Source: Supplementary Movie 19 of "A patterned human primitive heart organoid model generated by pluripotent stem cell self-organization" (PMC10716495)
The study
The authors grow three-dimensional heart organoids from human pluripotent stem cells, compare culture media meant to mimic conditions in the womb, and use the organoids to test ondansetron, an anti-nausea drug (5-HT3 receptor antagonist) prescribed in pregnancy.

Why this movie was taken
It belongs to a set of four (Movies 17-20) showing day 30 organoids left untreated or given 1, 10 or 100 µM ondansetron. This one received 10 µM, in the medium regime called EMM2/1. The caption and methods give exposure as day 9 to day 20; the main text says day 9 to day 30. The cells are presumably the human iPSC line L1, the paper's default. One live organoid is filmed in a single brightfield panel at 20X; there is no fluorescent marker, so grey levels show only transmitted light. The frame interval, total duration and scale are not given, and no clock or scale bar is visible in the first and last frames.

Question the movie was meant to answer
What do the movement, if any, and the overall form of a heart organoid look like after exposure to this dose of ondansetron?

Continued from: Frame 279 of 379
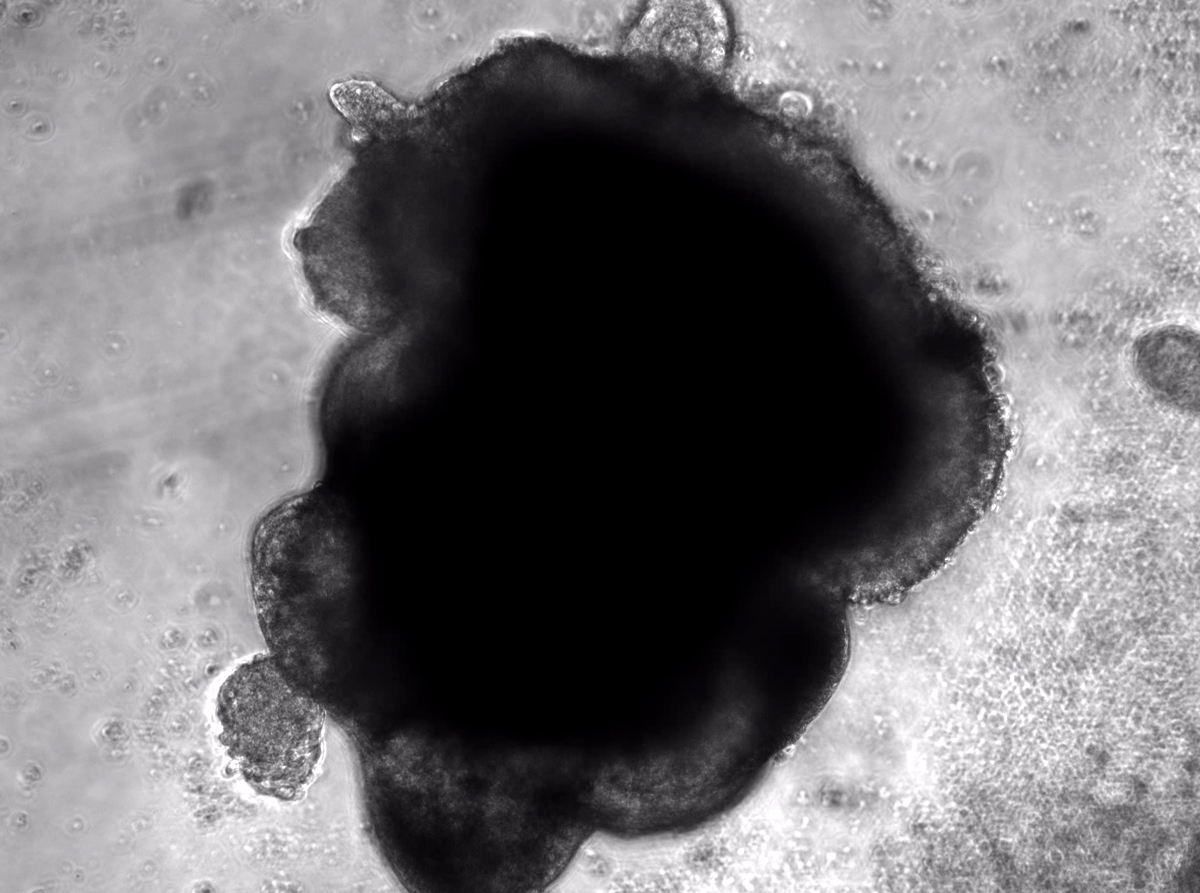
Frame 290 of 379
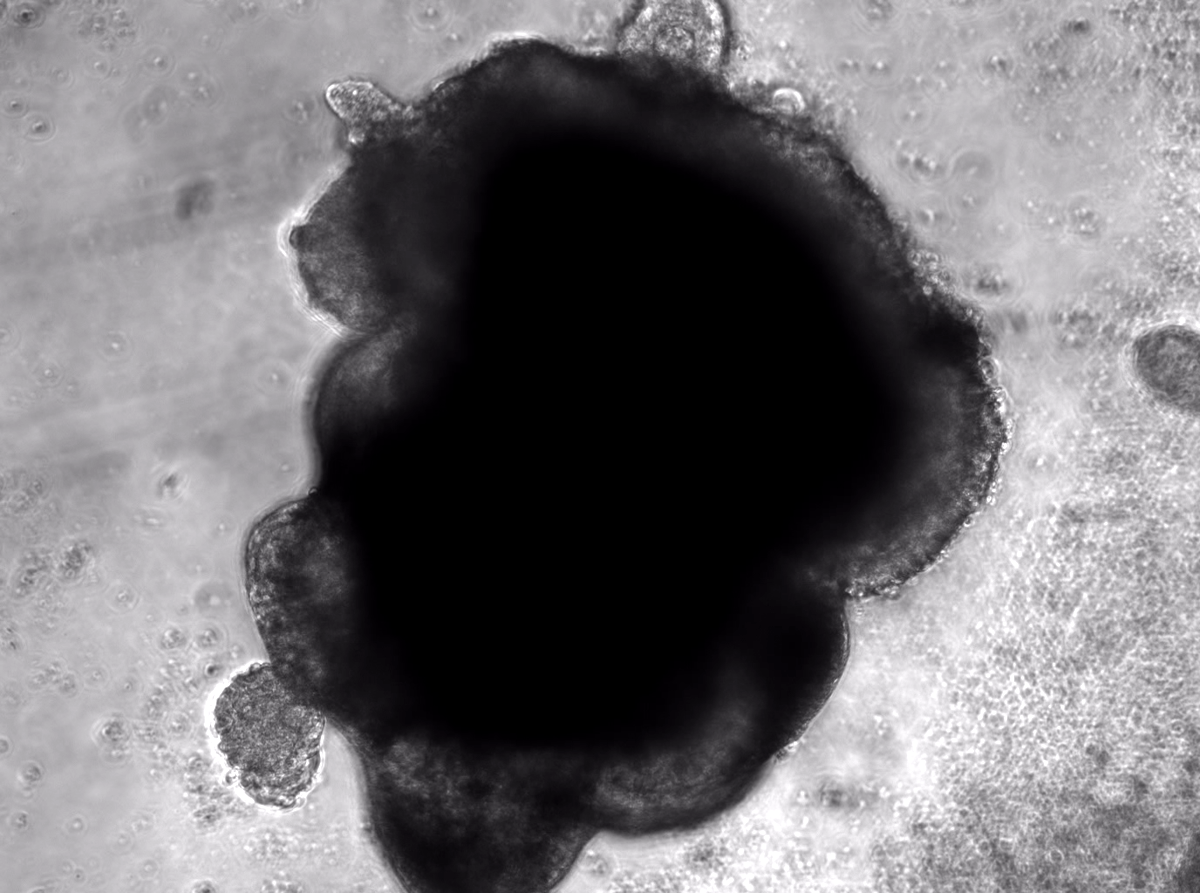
The organoid starts its twelfth beat within the predicted window. It rests through frame 286; the cluster begins to lose its sharpness at frame 287 and streaks at frame 288 as it dips with its neighbouring lobe, and by frame 290 it is sharp again but lower. The four cycles since frame 185 average about 26 frames, with no drift or missed beat.

The upper buds, cluster-side lobes and beaded rim have all shifted toward the cluster side by frame 290. The lowest lobes swung away from the cluster side at frame 288 and have already recoiled most of the way, so the organoid again turned about its middle before the lower part let go. The cluster-side lobe's internal texture travels largely with its margin, as expected of tissue carried by contraction elsewhere. The lowest lobes lead by less than a frame, which could mark nearness to the first tissue to shorten or merely a lighter load, so the edge cannot show how activation spreads through gap junctions. The cluster and rim are near full displacement now, with most of the relaxation still to come.

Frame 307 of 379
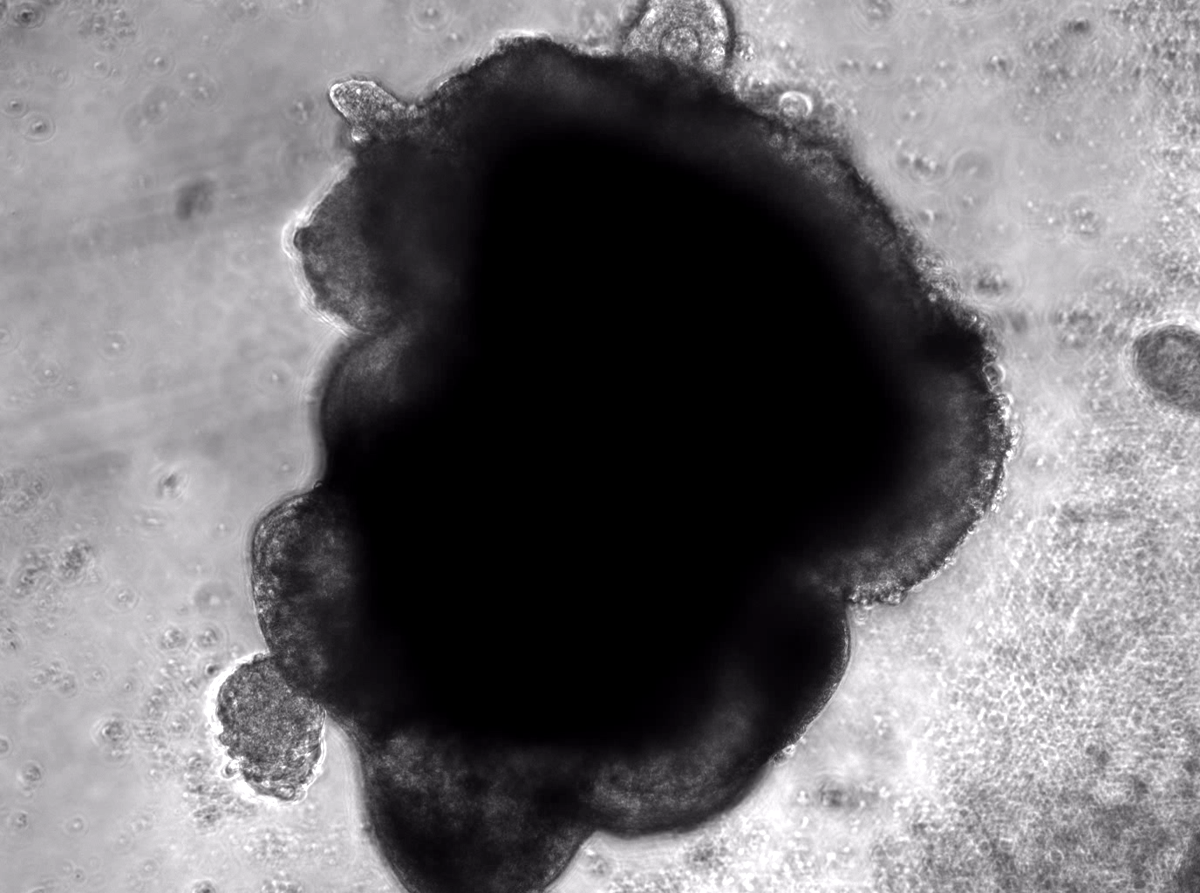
The organoid relaxes from its twelfth beat and then rests. Its upper buds, cluster-side lobes and beaded rim swing back away from the cluster side, while the granular cluster rises and the rim sinks. About 70 to 80% of the displacement remains at frame 293 and 20 to 30% at frame 296; the tissue is nearly settled by frame 299 and still by about frame 302, roughly 11 to 14 frames after onset. Earlier beats took about as long, so relaxation shows no sign of slowing, as might be expected if calcium clearance were becoming impaired.

The rim's small surface bodies keep their places relative to one another as the lobe moves, which fits a surface layer carried passively by contraction deeper in the tissue. No extra twitch appears through frame 307. The leading cardiomyocytes are probably in slow depolarisation again, and the next beat is due near frames 313 to 314.

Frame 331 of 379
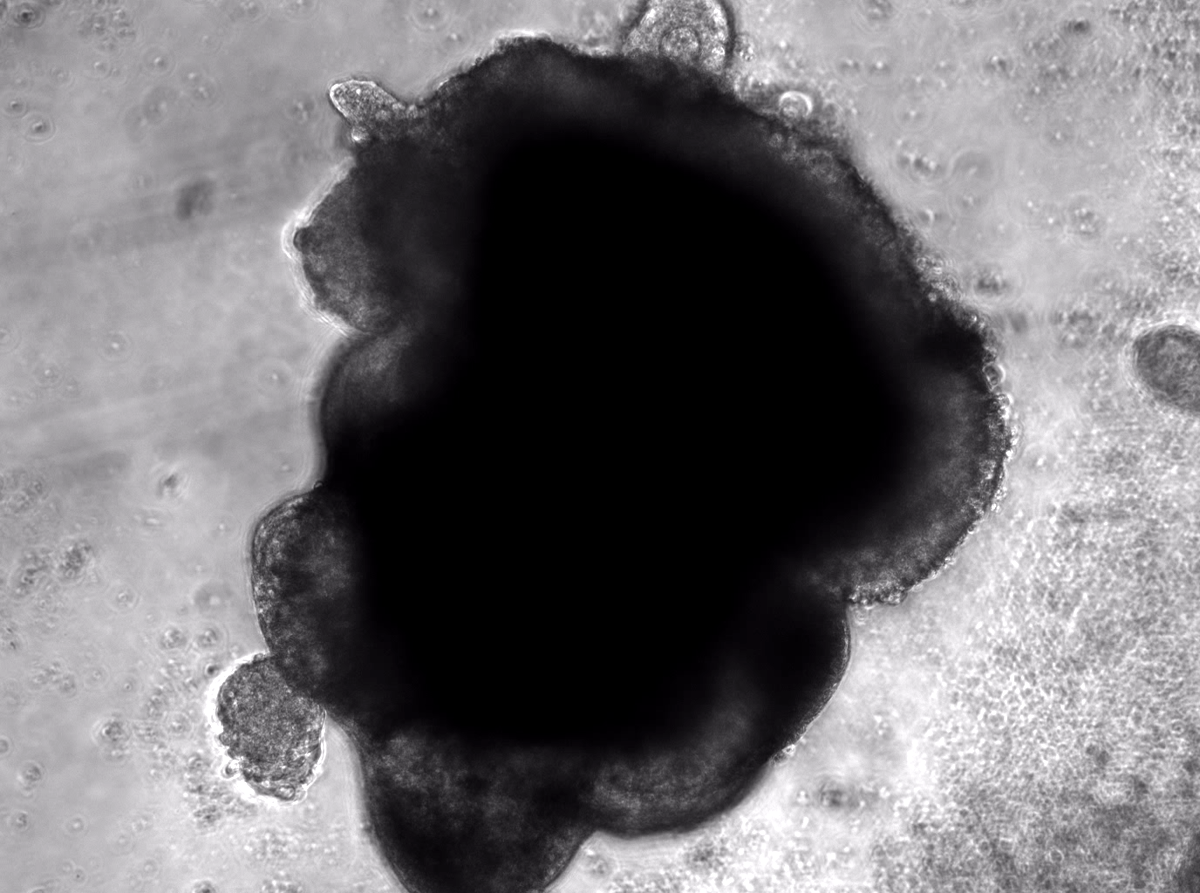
The organoid beats a thirteenth time, again within the predicted window. It is at rest through frame 312 and starts at frame 313. By frame 315 the beaded rim and its dark patch have risen and moved toward the cluster side, and the granular cluster has dipped. Most of this displacement remains at frame 319, little is left at frame 323, and the tissue is settled by frame 327 and still at frame 331.

The five cycles since the onset near frame 185 still average about 26 frames, so the pacing remains steady. Such a rhythm can arise within cardiomyocytes themselves. In other work, 5-HT3 receptors are cation channels best known from neurons, though they have also been reported on mitochondria of mouse cardiomyocytes [PMC10179570]. Blocking them need not silence this automaticity; any effect of ondansetron on beating could instead involve hERG, whose current it inhibits [PMC6593233], or altered development. This movie cannot separate those possibilities. The next beat is due near frames 338 to 339.

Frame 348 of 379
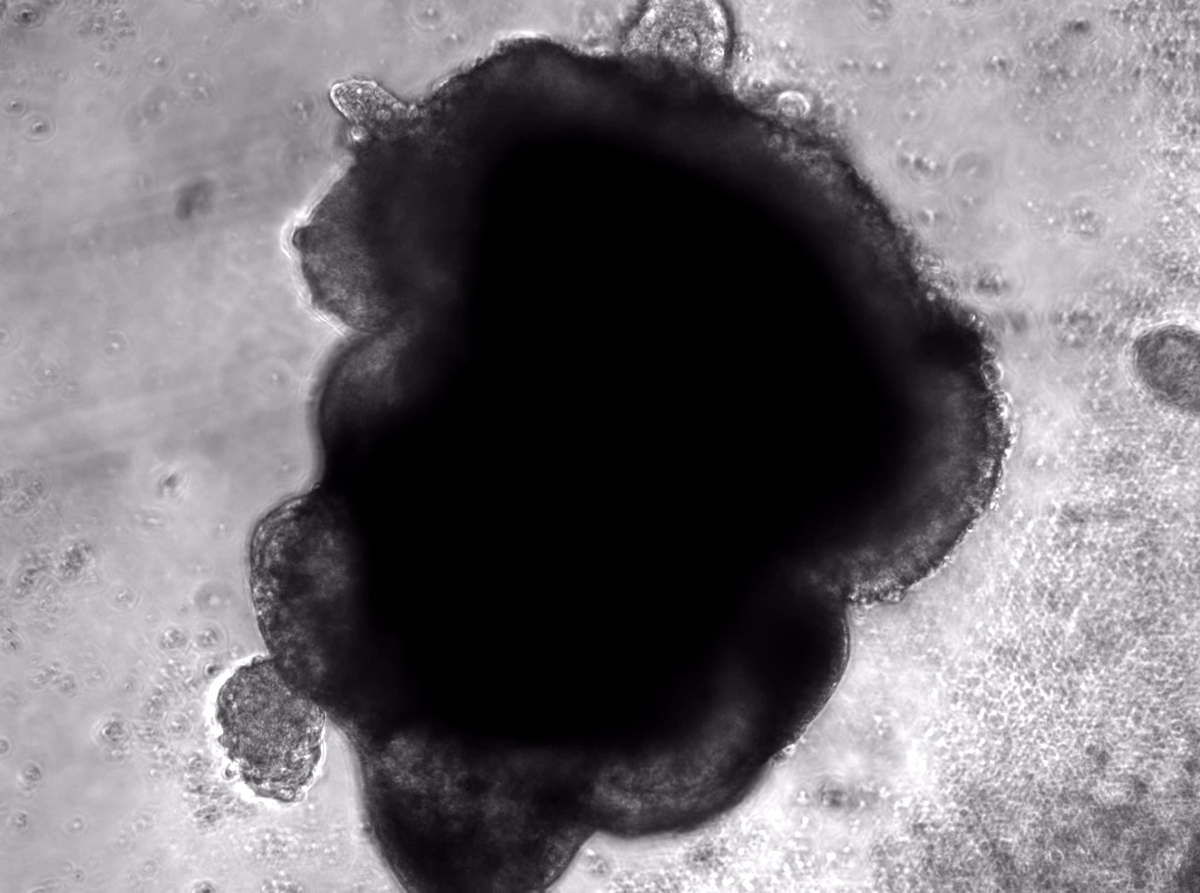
The organoid beats a fourteenth time, again within the predicted window, and is well into relaxation by frame 348. It rests through frame 338. At frame 339 the granular cluster is streaked and lower, the lobe beside it has moved slightly outward and the lowest lobes have swung away from the cluster side, so this frame again catches the fast upstroke. By frame 342 the cluster is sharp and just starting back, while the rim is near its full displacement. About a quarter of the displacement remains at frame 348, nine frames after onset, which matches earlier beats.

Six cycles since the onset near frame 185 now average about 26 frames, with no missed or extra beat. The rocking shows no fading, so the cardiomyocytes are probably still restoring their calcium stores and meeting the ATP demand of myosin and the calcium pumps between beats, although edge movement remains a poor measure of force. The next beat is due near frames 364 to 365.

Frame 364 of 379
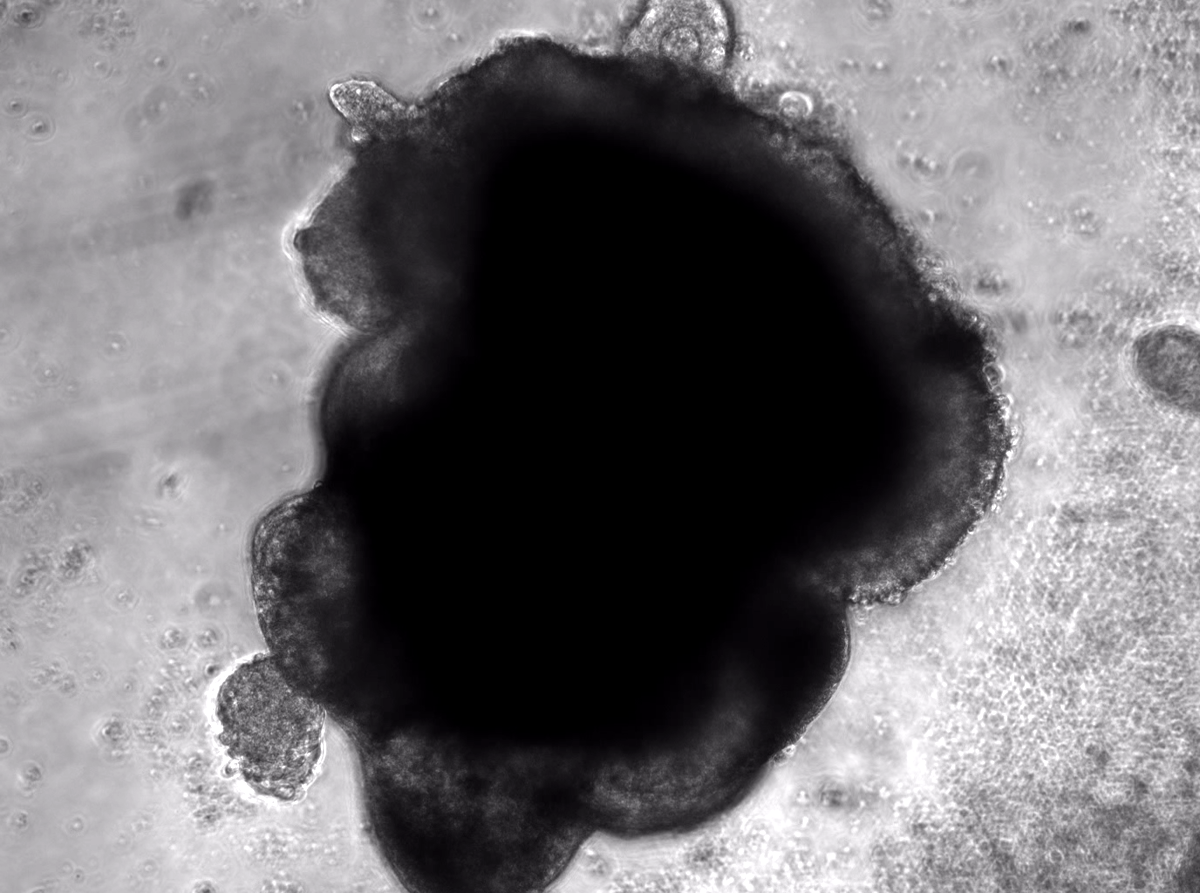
The organoid finishes relaxing from its fourteenth beat and then rests through frame 364. Its cluster-side margins and beaded rim ease the last quarter of the way back, with about a tenth left at frame 350 and almost nothing by frame 353. From there the lobes, rim and granular cluster hold still, and at frame 364 the cluster is still sharp and in its resting place, so the fifteenth beat has not visibly begun.

The last onset was at frame 339, and a 25- to 26-frame cycle puts the next at about 364 to 365, so this is not a delay. The leading cardiomyocytes are probably at the end of slow depolarisation, close to the threshold for firing, with sarcoplasmic calcium stores reloaded and sarcomeres relaxed. The unbroken rest also shows no premature twitch, although electrical events too small to move the edge would go unseen. If the rhythm holds, the lowest lobes and the cluster should move within the next frame or so, with the rim just behind.

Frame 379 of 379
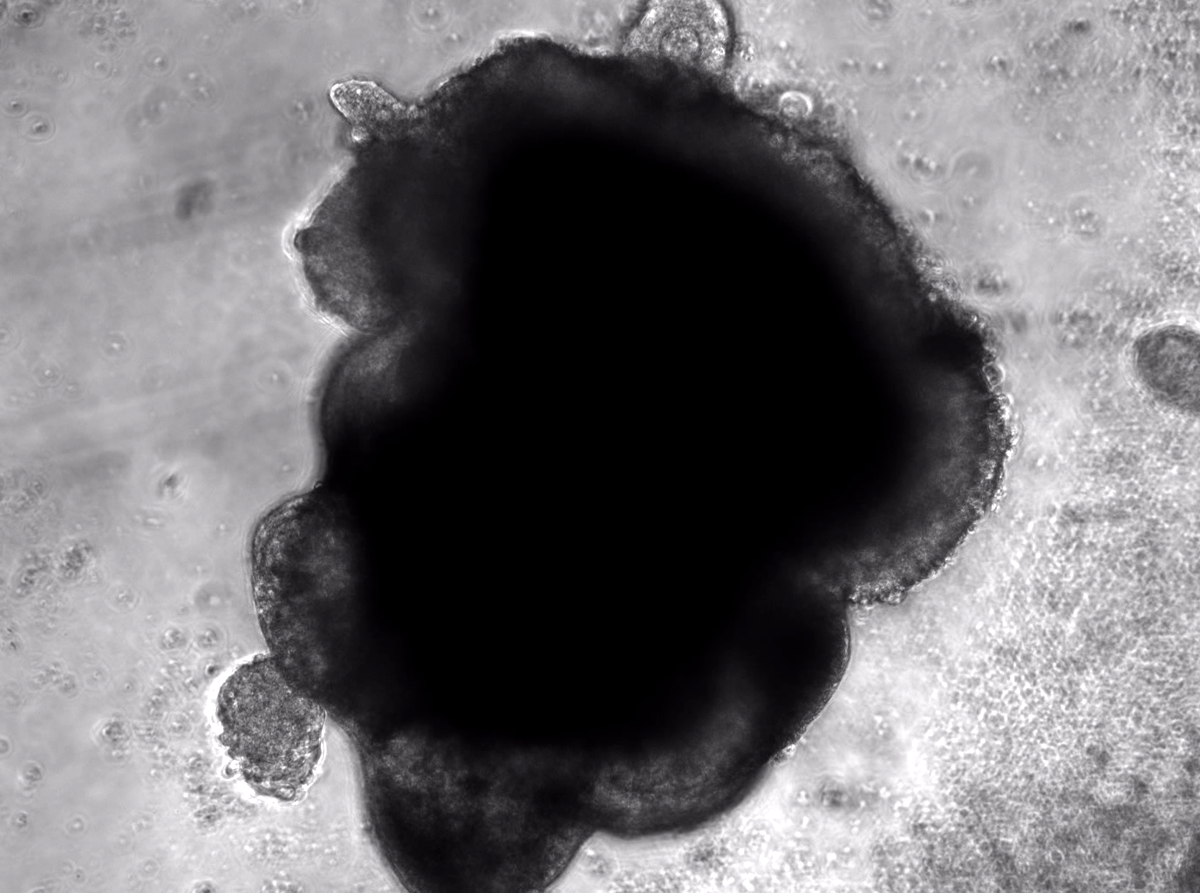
The organoid beats a fifteenth time and returns to rest. It starts at frame 365, 26 frames after the last onset, as the granular cluster streaks and the lowest lobes swing away from the cluster side. By frame 367 the beaded rim and its dark patch have risen and been drawn toward the cluster side, and the cluster has dipped fully. The tissue eases back through frames 369 and 371, with less than a fifth of the displacement left at frame 374, and is essentially at rest at frame 379, the same quick shortening and slower relaxation as before.

Fourteen cycles between the beats at frames 5 and 365 average about 25.7 frames, without a visible missed or extra beat. After 10 µM ondansetron, this organoid therefore retains cardiomyocytes that pace, couple and relax reliably, and its lobed form returns to the same resting shape each time. Whether its rate, force or structure differs from normal needs the untreated organoid, a known frame interval and direct electrical or calcium recordings.

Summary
This day 30 organoid beats spontaneously and regularly. Cardiomyocytes, probably in or beneath the opaque core, depolarise, excite their neighbours through gap junctions and shorten together, carrying the outer lobes with them. It beats 15 times, starting near frames 5, 31, 57, 83, 108, 133, 160, 185, 210, 236, 262, 288, 313, 339 and 365. Cycles average about 25.7 frames, without a missed or extra beat, visible drift or fading: each beat moves the granular cluster by about 1% of the organoid's width, constant to within a few per cent.

Each contraction displaces the tissue within about two to four frames. Half of the displacement is gone some seven frames after onset and nine tenths after 10 to 12, as expected while calcium is cleared and stretched tissue recoils; rest fills roughly the remaining half of the cycle. During each upstroke the organoid turns by about 0.7 degrees about its middle, and the lowest lobes lead and recoil first. Its lobes return to the same resting form (frames 1, 177, 204 and 379), with no visible growth or detachment.

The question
The movie partly answers the question. It clearly shows that this organoid moves after 10 µM ondansetron: the beats are small, rhythmic and followed by apparently complete relaxation at the edge. Compare rest at frames 204 and 379 with contraction at frame 290; frames 365 to 379 follow one beat through. Its form is lobed, cohesive and stable, around a core too thick to show chambers or cell types.

The movie alone cannot say whether the drug changed either feature. In the companion movies, one organoid each, cycles last 12 frames untreated, about 15 at 1 µM and about 43 at 100 µM, so beating would slow with dose if all were filmed at the same frame rate, which is not stated. The share of the cycle spent clearly displaced, which does not depend on frame rate, is about a third both here and in the untreated organoid. Edge movement at 10 µM is no smaller than in the untreated organoid, but it is much smaller at 100 µM. Replicates and known frame intervals are needed. Exposure may have ended at day 20, so any difference may be a developmental after-effect rather than acute drug action.

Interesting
1. Beat intervals stay within about a frame or two of 25.7 across 14 cycles, suggesting one dominant pacemaker group. The regularity is clear; its cause is a guess. Calcium or voltage imaging could locate the leading site, and HCN or ryanodine receptor blockers could test the mechanism.

2. The organoid largely turns as one body: upper buds and rim move toward the cluster side while the lowest lobes swing the other way (frames 185 to 187 and 288 to 290). A simple turn accounts for about 70% of the edge motion and the rest is deformation. Contraction running obliquely through the core, or pulling against an attachment, could cause it. The turning is fairly certain, the cause less so. Freeing or repositioning the organoid, then staining for cardiac troponin T, would test this and show whether edge motion misreports force.

3. The lowest lobes move before the rim at every clearly tracked beat, by a little under one frame on average, and the granular cluster also starts early (frame 159). This could reflect activation from the lower part of the organoid, or just a lighter load there. The order is consistent, but its meaning is uncertain. Faster imaging with a calcium reporter could distinguish these.

